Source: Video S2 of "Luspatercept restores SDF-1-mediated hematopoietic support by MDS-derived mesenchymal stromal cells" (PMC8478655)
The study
The authors ask whether luspatercept, a drug that traps TGF-β family ligands, acts on bone marrow mesenchymal stromal cells from patients with myelodysplastic syndromes (MDS). They pre-treat stromal cells with the ligand GDF-11 and/or RAP-536 (the murine luspatercept analog), co-culture human hematopoietic stem and progenitor cells (HSPCs) on them for 7 days, and test how those HSPCs behave.

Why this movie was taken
It follows co-cultured HSPCs in a living animal. This is the GDF-11 plus RAP-536 condition; a companion movie shows GDF-11 alone. The caption calls the HSPCs themselves treated, but the main text says the stromal layer was pre-treated. HSPCs labelled with CM-DiI (magenta) were injected into the circulation of 48-h-old zebrafish embryos carrying Tg(kdrl:EGFP), which marks the vasculature (green). Single-panel fluorescent confocal time-lapse of the tail region, focused on the caudal hematopoietic tissue (CHT). The printed clock (h:min:sec) runs from 0 to 15:56:00 over 240 frames, about 4 min apart if evenly spaced. Scale bar 100 µm.

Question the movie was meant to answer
Where are the injected human cells in the tail over time, and how do their number, movement and relation to the vessels behave?

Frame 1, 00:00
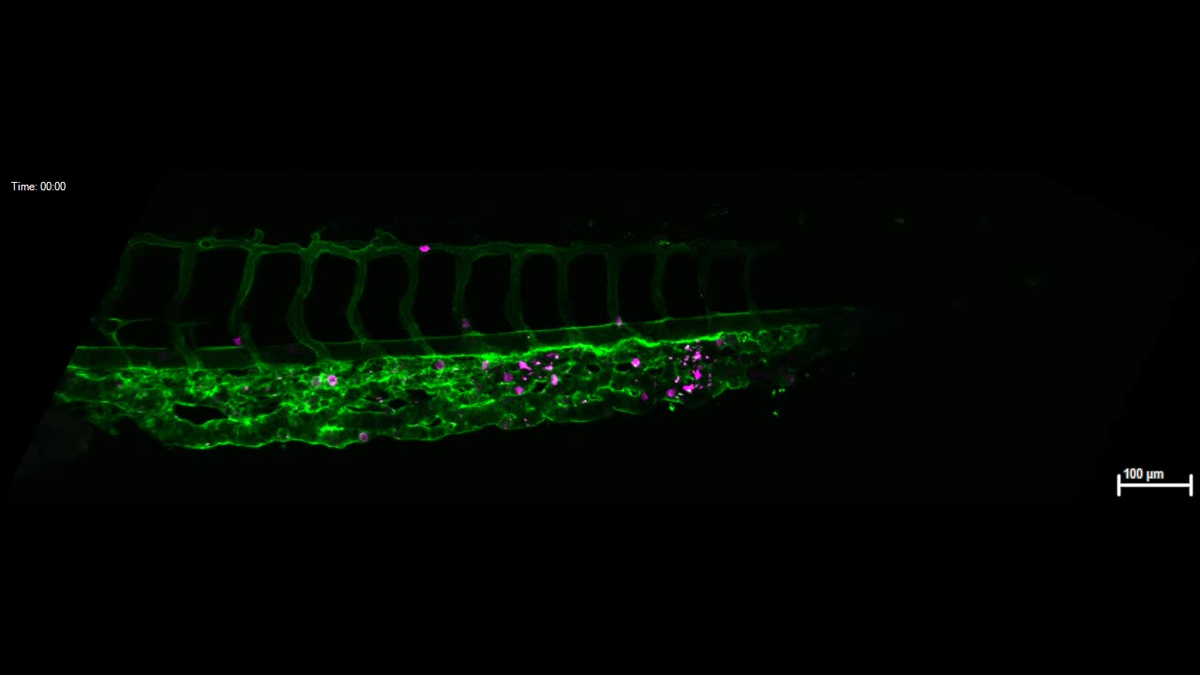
The caudal hematopoietic tissue (CHT) is the zebrafish embryo's temporary blood-forming niche, comparable to mammalian fetal liver. Here kdrl:EGFP outlines its endothelium. The caudal artery runs straight along the tail and gives off intersegmental vessels that rise to the dorsal longitudinal vessel. Beneath it, the caudal vein plexus forms a honeycomb of sinusoids, where slow flow and unlabelled stromal cells normally let the fish's own stem cells arrest, cross the wall and become wrapped by endothelium. Human HSPCs can probably use some of the same cues, such as CXCL12 acting on CXCR4. The experiment asks whether HSPCs previously cultured on stroma exposed to GDF-11 plus RAP-536 can lodge and stay in this niche.

Circulation has already delivered the human cells, and most CM-DiI signal lies in the plexus, concentrated toward its caudal half. Round, roughly 10–15 µm bodies are probably intact HSPCs, while the smaller, irregular bright specks clustered there could be fragments or dye taken up by host macrophages. A few cells lie outside the plexus, at the artery and intersegmental vessels and on the dorsal vessel. One still frame cannot separate active adhesion from passive trapping, nor cells inside the lumen from those beyond the wall.

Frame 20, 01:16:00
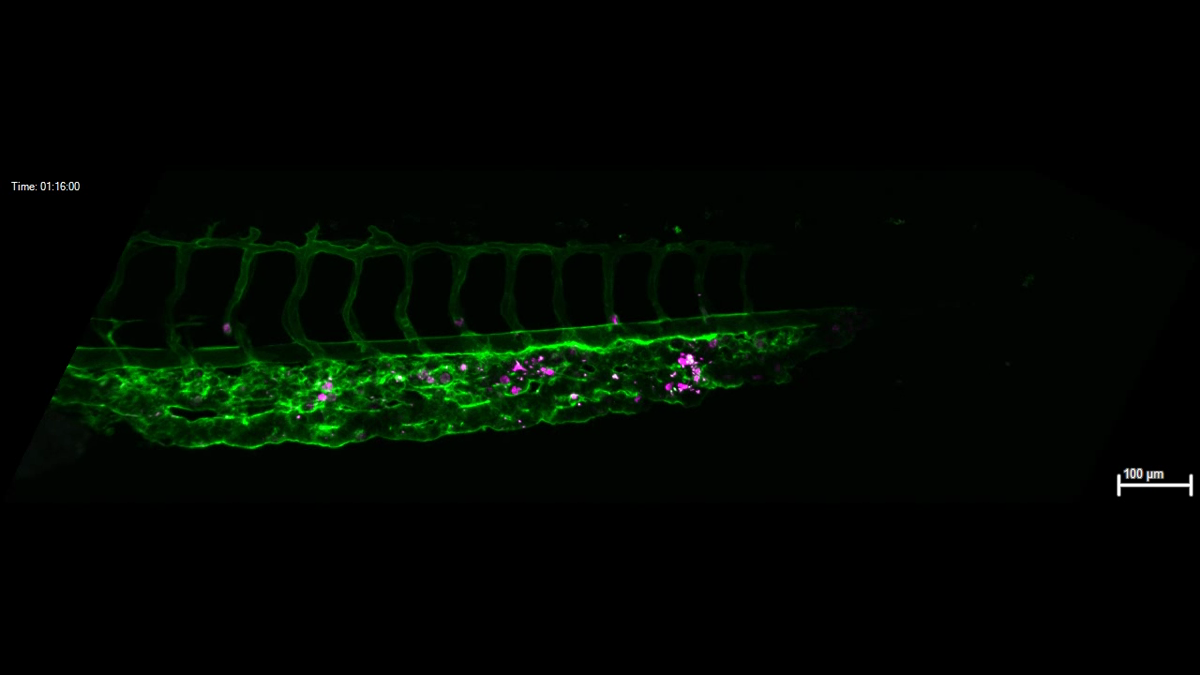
Host circulation is delivering more human cells while the CHT begins to sort them into movers and stayers. Between 00:08 and 00:12 a large, elongated CM-DiI body lodges beside the scattered specks of the caudal plexus, then compacts against them and stays. It appears whole within one 4-min step, so arrest of an incoming cell or small clump explains it better than gathering of the specks; retained dye still does not prove viable engraftment. A bright round HSPC similarly appears in the mid-plexus at 01:00. At 01:04 faint smeared bodies in the caudal artery are likely cells in transit.

The dorsal-vessel cell travels about 200 µm caudally by 00:28, turns into an intersegmental vessel, descends it at up to 18 µm/min and is gone by 00:48. Its dorsal-to-ventral route suggests a vein, and its speed, far below free flow, suggests rolling or repeated lodging. A ventral plexus cell creeps, then shifts some 40 µm toward the head in 4 min, as caudal vein flow would push it, and is gone by 01:16.

Two cells hold at intersegmental bases, perhaps trapped by the narrow lumen, while a third climbs about 20 µm.

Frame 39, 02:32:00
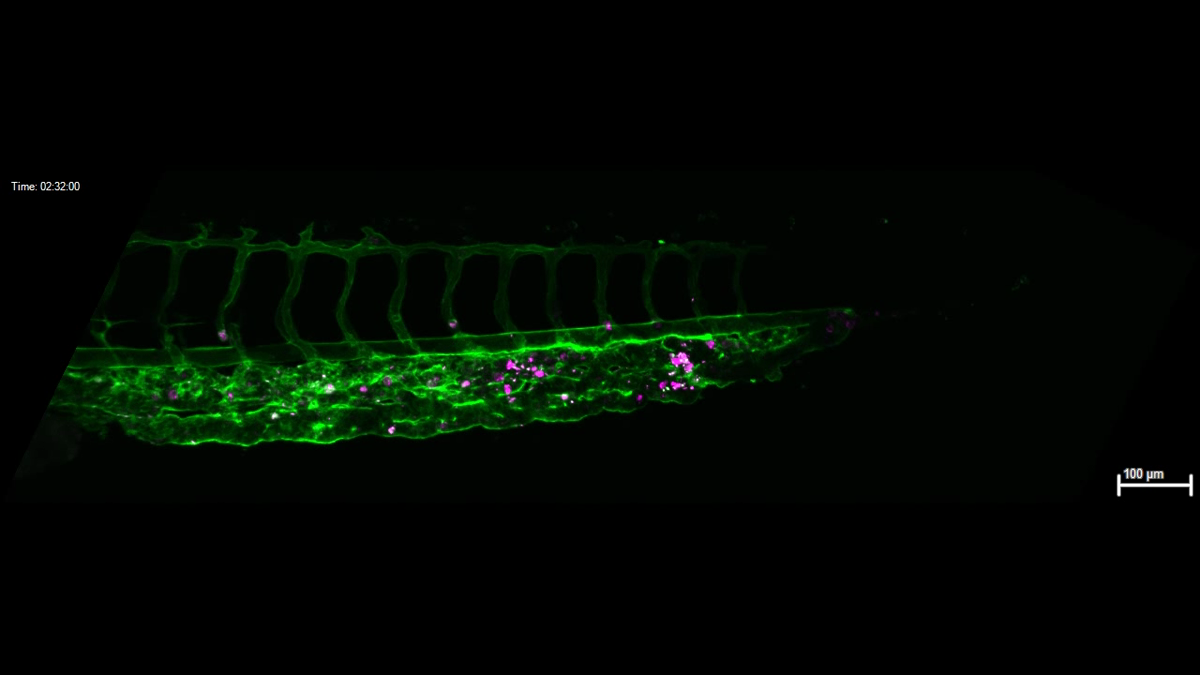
The CHT is holding some human cells while releasing others toward the head, along the route of venous return. In the middle of the plexus, one round HSPC hardly moves until 01:28, then travels ventrally and headward at about 3 µm/min. At 01:56 a matching bright cell is some 270 µm farther headward, so it was probably swept off once it reached a wider channel. A neighbour in the dorsal plexus creeps until 02:20, then passes a dimmer cell, covering about 50 µm in the last 12 minutes. Such pause-and-go travel suggests adhesions that form and break, through rolling or crawling along endothelium. An irregular, lobed CM-DiI body also moves headward along the ventral vein; it may be a deformed HSPC or a host macrophage carrying dye.

Two intersegmental cells and the caudal cluster stay. The third intersegmental cell, which had climbed, slides back about 14 µm toward the artery after 01:36, so its hold on the wall is loose or the push of flow varies. One plexus HSPC also holds, with increasingly overlapping EGFP and CM-DiI. Endothelial wrapping is possible, but so are macrophage uptake and simple overlap in depth.

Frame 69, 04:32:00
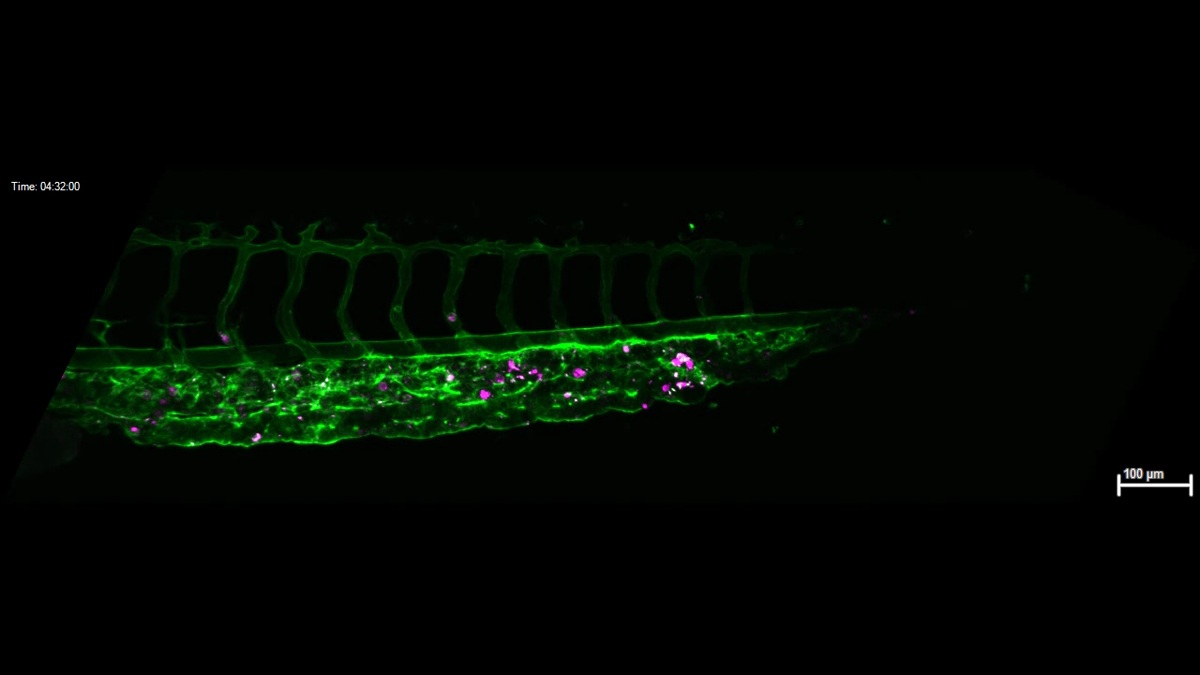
The CHT is now exchanging human cells around a persistent core. Round HSPCs pass through the ventral plexus from 02:36, several at once by 02:52, and are gone by 03:12; others newly occupy its middle and caudal parts at 04:32. Cells are probably still being delivered or redistributed, with many contacts too weak to last.

The lobed body keeps close to the ventral vein wall, moving about 180 µm headward in uneven steps, averaging 1.5 µm/min. This favours crawling or repeated adhesion over free flow, though a dye-laden macrophage remains possible. The third intersegmental-base cell is gone by 03:04, so its lodging was reversible.

The EGFP-overlapping body gives way at 03:04 to a round, CM-DiI-bright HSPC just ventral to it, wearing an EGFP cap, while small specks remain dorsally. This cell holds until about 03:40, then slides ventrally and headward and is gone by 04:12. Either the original HSPC came out of its endothelial pocket or a newcomer settled against it; both weaken the case for stable wrapping. Two intersegmental cells, the caudal cluster and a dim plexus HSPC stay.

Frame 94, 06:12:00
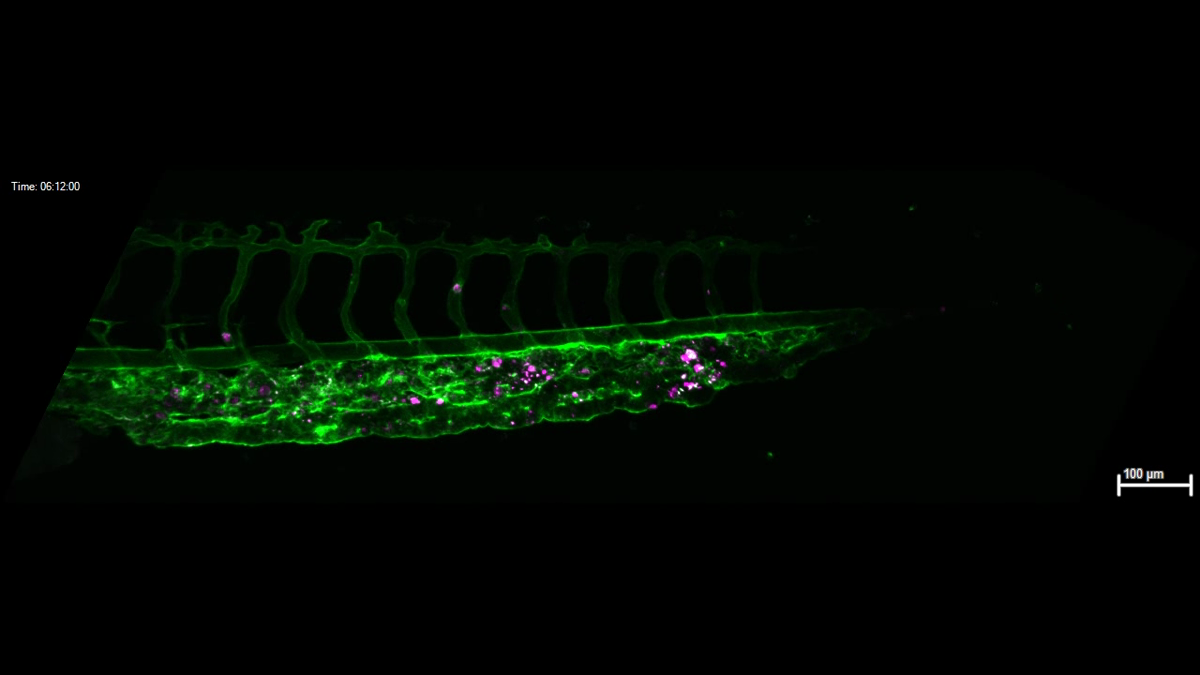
The CHT is still letting some human cells slip along its sinusoids while braking or holding others. Beneath the artery, one round HSPC travels about 75 µm headward by 04:48, slows almost to a stop between 05:08 and 05:24, then moves on into the mid-plexus group. A second stays near a dim, stationary neighbour until about 05:08, then travels headward at roughly 2 µm/min until about 06:00. This stop-and-go pattern suggests adhesions that form and give way or narrowing sinusoids, and the shared direction suggests venous flow contributes.

The lobed body instead speeds up to about 6 µm/min and is gone from the ventral vein by 05:04. A rounder cell farther headward creeps from 05:12 and is absent by 06:04, so departure continues.

At the ventral margin, one cell flattens and partly rounds again without leaving, probably deforming against vessel wall, though a dye-laden macrophage is possible. One intersegmental cell climbs some 40 µm in bursts while the other stays lodged. The caudal cluster persists, with fainter signal appearing beside it, either new arrivals or shed dye.

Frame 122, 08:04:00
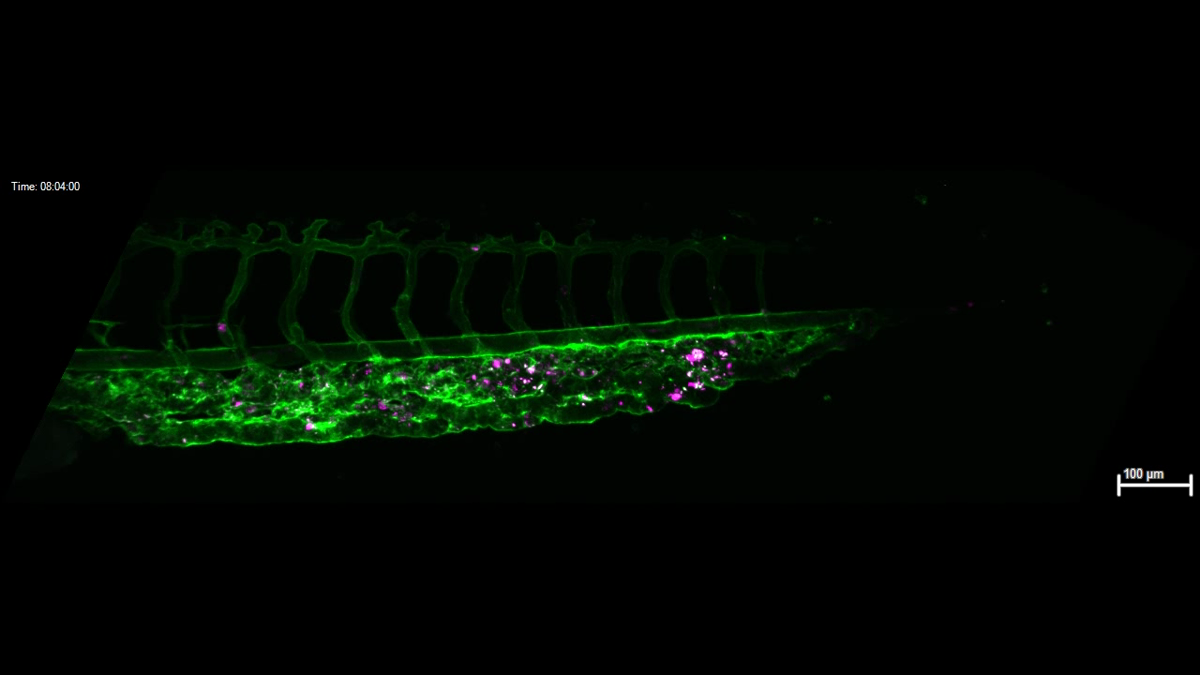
The CHT keeps exchanging human cells, and a late burst of arrivals shows that arrest and release are both still happening. The two bright mid-plexus HSPCs leave first: one is gone by 06:32, the other by 06:48. At 07:28 several bright CM-DiI bodies, some elongated, suddenly occupy the headward plexus, and most are gone 4 minutes later, so their contacts were very brief. From 07:36 one body holds at an EGFP-bright patch of ventral endothelium. Another brakes from roughly 2 µm/min to a standstill by 07:56 and then keeps its place, consistent with firm adhesion or a sinusoid too narrow to pass.

One intersegmental HSPC climbs about 50 µm in two steps to reach the dorsal vessel by 06:56, then stays at the junction. This argues against permanent plugging of its vessel, but flow and crawling could both contribute. Bright CM-DiI bodies also flash through other intersegmental vessels: an oval one at 07:36 and a long, stretched one at 07:44, each gone in the next 4 minutes, probably cells or clumps squeezing through or smeared during the scan. The headward intersegmental cell edges about 15 µm dorsally, and the caudal cluster persists.

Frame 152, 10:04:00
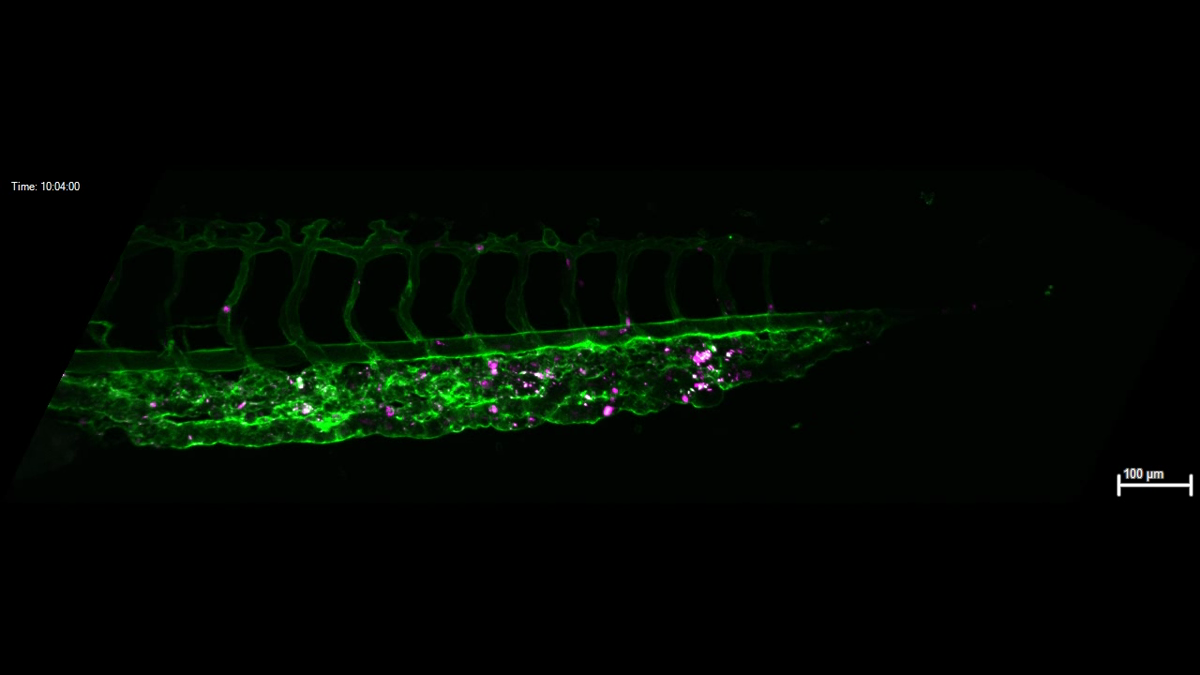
The CHT can still free a cell hours after it has lodged, while holding another nearby for the whole interval. From the edge of the caudal cluster, one large, round HSPC edges headward and ventrally at about 0.7 µm/min until 09:24, then speeds up to roughly 2–3 µm/min and is beside the ventral vein wall by 10:04. This slow start and faster run suggest that adhesions give way, or that the cell squeezes out into a wider sinusoid where venous flow helps. By contrast, the HSPC that braked in the headward plexus before 08:00 stays within about 10 µm of its place, as do the cluster's main mass and the cell parked at the dorsal vessel junction.

Delivery also continues. Bright bodies appear near the headward artery at 08:44, gone by 08:52, and again at 09:24–09:32. By 09:44–10:04, several elongated ones occupy the dorsal vessel, caudal intersegmental vessels and the artery, probably deformed by narrow lumens or flow.

The body at the EGFP-bright ventral endothelium leaves by 08:44, so that contact was reversible. The headward intersegmental cell climbs about 25 µm, slowing as it goes. A new EGFP-overlapping spot persists from about 08:52 in the headward plexus; dye uptake or close endothelial contact could explain it.

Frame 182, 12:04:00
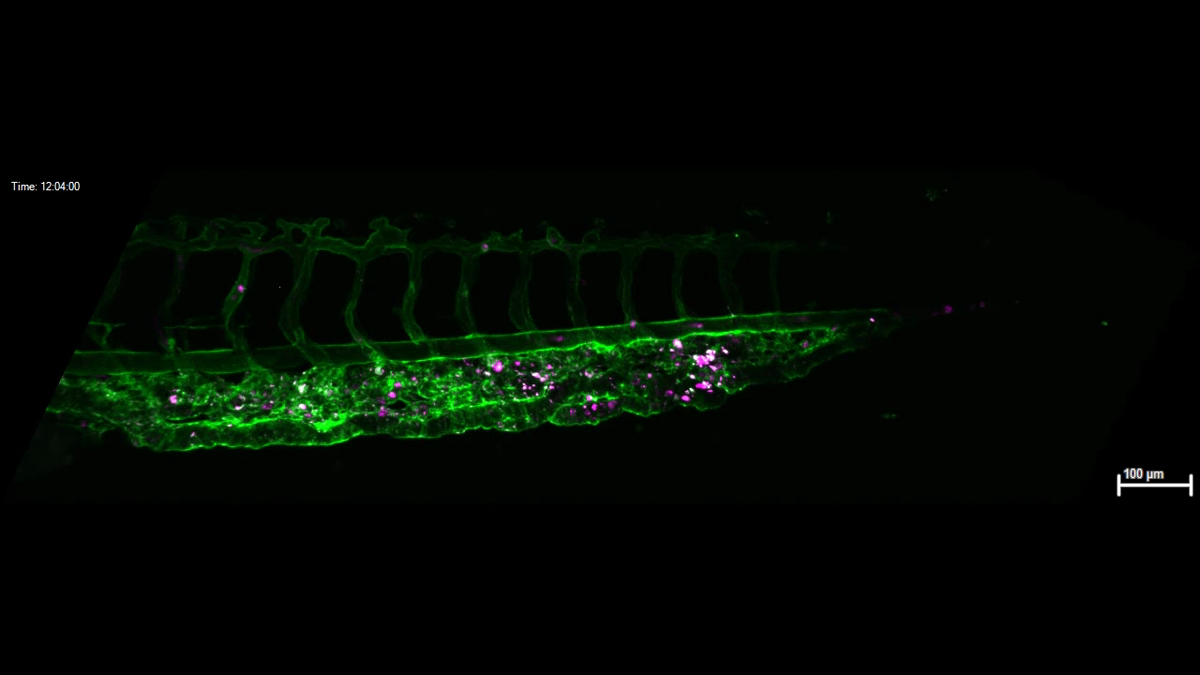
Most sinusoidal contacts in the CHT are still brief, but some CM-DiI bodies now move in ways that flow does not explain. The large cell freed from the caudal cluster turns back: from 10:04 to 10:28 it moves about 55 µm caudally and dorsally, against the usual headward venous return, then wanders within some 50 µm through 12:04, stretching and rounding. A speckled body overlying the artery creeps to its dorsal side by 10:48, roams there until about 11:30, then probably crosses back toward the plexus by 11:48. Arterial flow would sweep a luminal cell away, so this one is probably in the tissue. Both behaviours suggest active crawling by an HSPC or, more likely for the speckled body, a macrophage carrying dye; macrophages engulf human CD34+ cells within hours in other zebrafish embryos [PMC11063059].

From 10:24 another body moves roughly 75 µm caudally beyond the visible vessel tip. The headward intersegmental cell climbs about 35 µm at 0.3 µm/min, more like crawling than flow.

Streaks near the tail tip at 10:52 and 11:44 show that cells still circulate. The caudal cluster and the braked headward-plexus HSPC hold, a new body lodges at the cluster's dorsal edge by 11:40, and a dorsal mid-plexus body is left ringed by EGFP.

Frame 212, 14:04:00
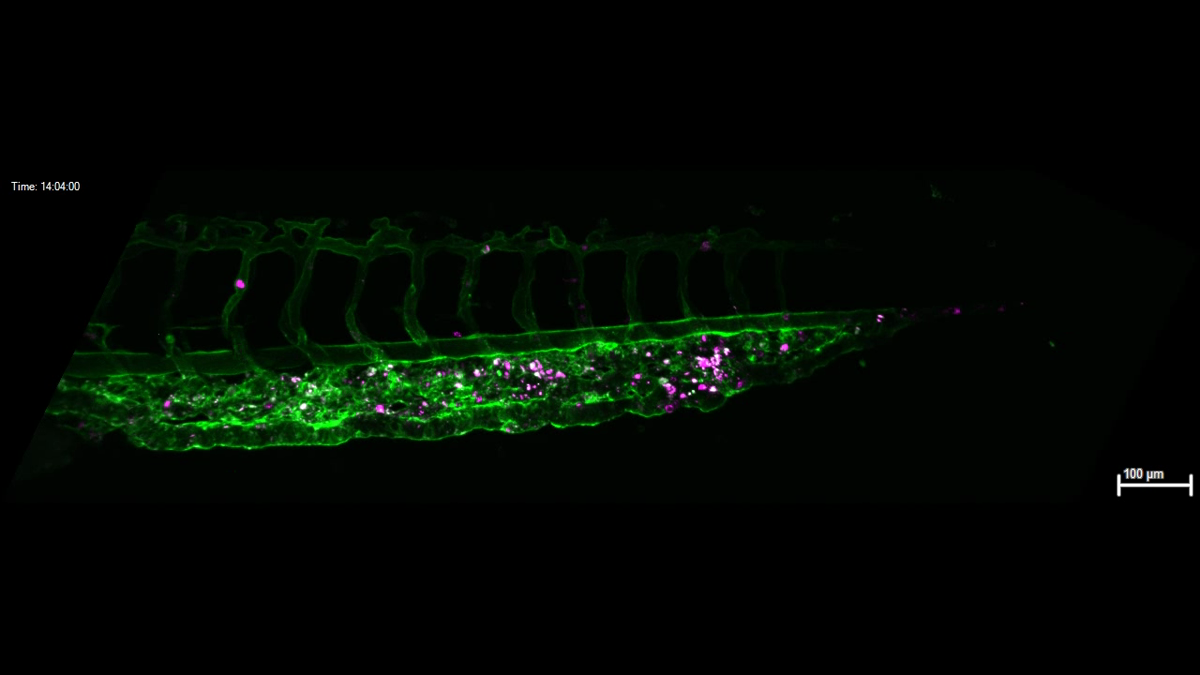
The CHT's strongest-looking retention sites are themselves turning over, while the main caudal cluster keeps its CM-DiI. The headward-plexus HSPC that had held its place for almost five hours loosens at 12:48, moves headward and ventrally at about 4–5 µm/min and is gone by 13:08. The body at the cluster's dorsal edge rounds up, edges headward and ventrally at about 0.7 µm/min and is gone by 12:52. Both attachments were reversible.

In the headward intersegmental vessel, a second CM-DiI body comes up below the climber by 12:44, lies dorsal to it at 12:56 and has merged with it into one larger, brighter body by 13:36, which settles about 10 µm back and stops. The vessel was therefore passable beside the first cell; adhesion between two HSPCs or engulfment by a phagocyte could join them.

The ringed dorsal mid-plexus body loses its compact outline, weakening the case for stable wrapping there, but the EGFP-overlapping spot in the headward plexus persists. Ventral to the cluster, a mixed body becomes more EGFP-dominated and ring-shaped CM-DiI bodies appear from 13:28; macrophages digesting labelled material could explain both. Bright groups at 12:44 and 13:44 disperse within about 12 minutes. The speckled body rests dorsal to the artery from about 12:40.

